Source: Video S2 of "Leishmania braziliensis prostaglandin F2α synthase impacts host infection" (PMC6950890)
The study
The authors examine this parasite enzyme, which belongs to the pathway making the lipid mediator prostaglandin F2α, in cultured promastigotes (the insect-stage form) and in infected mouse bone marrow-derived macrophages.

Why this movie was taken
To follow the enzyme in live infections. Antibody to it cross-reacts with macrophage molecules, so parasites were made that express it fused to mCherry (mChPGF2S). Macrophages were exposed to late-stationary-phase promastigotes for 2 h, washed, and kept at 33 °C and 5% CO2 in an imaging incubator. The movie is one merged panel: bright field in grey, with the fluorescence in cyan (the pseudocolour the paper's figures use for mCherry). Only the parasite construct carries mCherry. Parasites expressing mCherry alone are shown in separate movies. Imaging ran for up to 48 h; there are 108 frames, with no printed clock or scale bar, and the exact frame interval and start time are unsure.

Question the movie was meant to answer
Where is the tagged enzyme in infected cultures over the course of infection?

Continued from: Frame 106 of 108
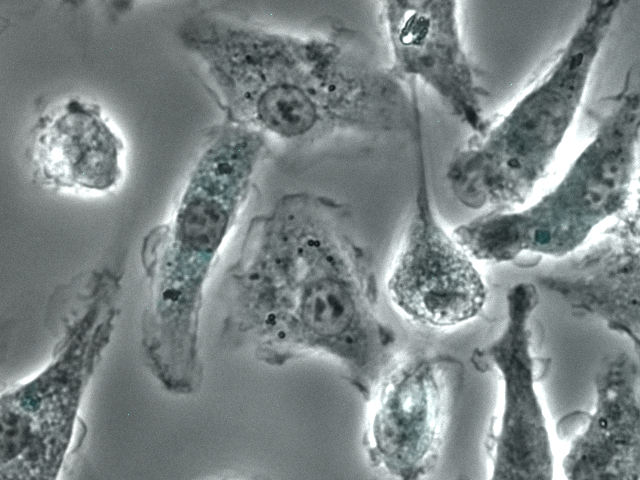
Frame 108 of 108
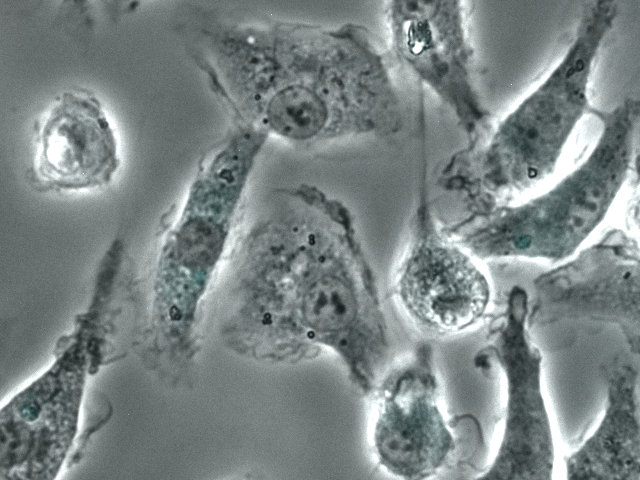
The right-hand macrophage carries its single parasite farther into the arm touching the upper cluster macrophage, even as the arm's dense ruffles flatten into thin ribs, probably actin-rich folds or retraction fibres. The parasite stays compact, with mChPGF2S concentrated in it, and no transfer or division is visible.

The bottom-left macrophage lengthens its process into a narrow spike, but its nucleus and labelled bodies barely advance. Its larger body still has a smaller one beside it and a thin flagellum, so this parasite is not a finished amastigote even now.

The upper cluster macrophage rounds up further on its thinning thread, with diffuse label and no parasite body. The lower cluster macrophage relaxes enough to show its nucleus, and its haze still fills the surrounding cytoplasm.

The movie therefore ends with few distinct parasites and with diffuse label in the hosts that lost theirs. Bleaching is not the main cause, because the right-hand and bottom-left bodies stay almost as bright as they were halfway through. Parasite breakdown with spread of label into the host is the best reading, but the movie cannot tell intact enzyme from freed mCherry, or cytosol from small vesicles.

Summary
Macrophages take up Leishmania promastigotes into phagosomes, where the parasites must convert to amastigotes or be killed. The frame interval is unsure; if the movie spans 48 h, one frame is about 27 min. At frame 1 most hosts in view already held labelled parasites, many spindle-shaped with a long labelled flagellum. Hosts then crawled, ruffled and reversed direction, moving parasites around their nuclei, while parasites broke down one host after another. The lower cluster macrophage lost its distinct parasites between frames 4 and 8 (about 3 h). The flat macrophage lost one at frames 12–15 and the other at 18–20 (about 9 h), and the far-left macrophage lost its parasite at frames 27–29 (about 13 h). In the macrophage above the flat cell, the flagellum was lost by frame 50 (about 22 h) and the body faded by frame 75 (about 33 h). In the upper cluster macrophage, flagella were gone by about frame 61 (about 27 h), and the last labelled remnants by frame 106. One round body without a visible flagellum in the right-hand macrophage persisted to the end, the best amastigote candidate, and the bottom-left macrophage still held a flagellated parasite. No division was seen. Killing is the likeliest cause of the losses but no viability marker reports it.

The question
Early on, mChPGF2S is in the parasites, filling body and flagellum. Later, as parasites fragment, diffuse label appears in their hosts and leaves the nucleus dark. In the lower cluster macrophage the total label did not fall when the distinct bodies disappeared. In the two thin, spread hosts diffuse label rose two- to threefold, and in the upper cluster macrophage three- to fourfold, although that cell also thickened. Macrophages at the lower right that carry no visible parasite stay dim throughout, so autofluorescence alone is a poor explanation. The right-hand and bottom-left bodies lose at most about a third of their brightness over the second half, so bleaching does not explain the losses. The paper's mCherry-only movie also shows labelled bodies and flagella and a weak host haze, even in a host without a visible parasite, so neither pattern is specific to the enzyme. The movie therefore supports release of label from broken parasites, not demonstrated secretion by living ones. It cannot separate cytosol from small vesicles, intact fusion from freed mCherry, or show enzyme activity.

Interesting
First, parasites differ in fate even inside one host: the flat macrophage's two broke up several frames apart, and right-hand bodies vanished around one that stayed round and equally bright. I am confident of the difference, not its cause. The survivor may be an amastigote or a condensed, inert parasite. A lysosomal dye, a viability reporter and an amastigote stage marker would test this.

Second, dark, sharply outlined droplets become conspicuous in the flat macrophage (frames 39–108), whereas phase-bright vacuoles dominated at frame 1. They could be lipid droplets, which are sites of eicosanoid synthesis in leukocytes (PMC12366855), or residual bodies. The identification is a guess, and they become conspicuous after its parasites broke up. BODIPY staining over time, with uninfected macrophages, would test it.

Third, diffuse host label follows parasite breakdown. Confidence is good for the sequence, low for the compartment. Other Leishmania molecules, lipophosphoglycan and GP63, leave the vacuole through the host secretory pathway (PMC6687203), but mCherry can also be cut from its partner in lysosomes (PMC3931630). Immunogold for both enzyme and mCherry, and matched quantification in mCherry-only infections, would distinguish these. The bright bead at a flagellar tip before that flagellum shortened (frames 43–58) also deserves a closer look.

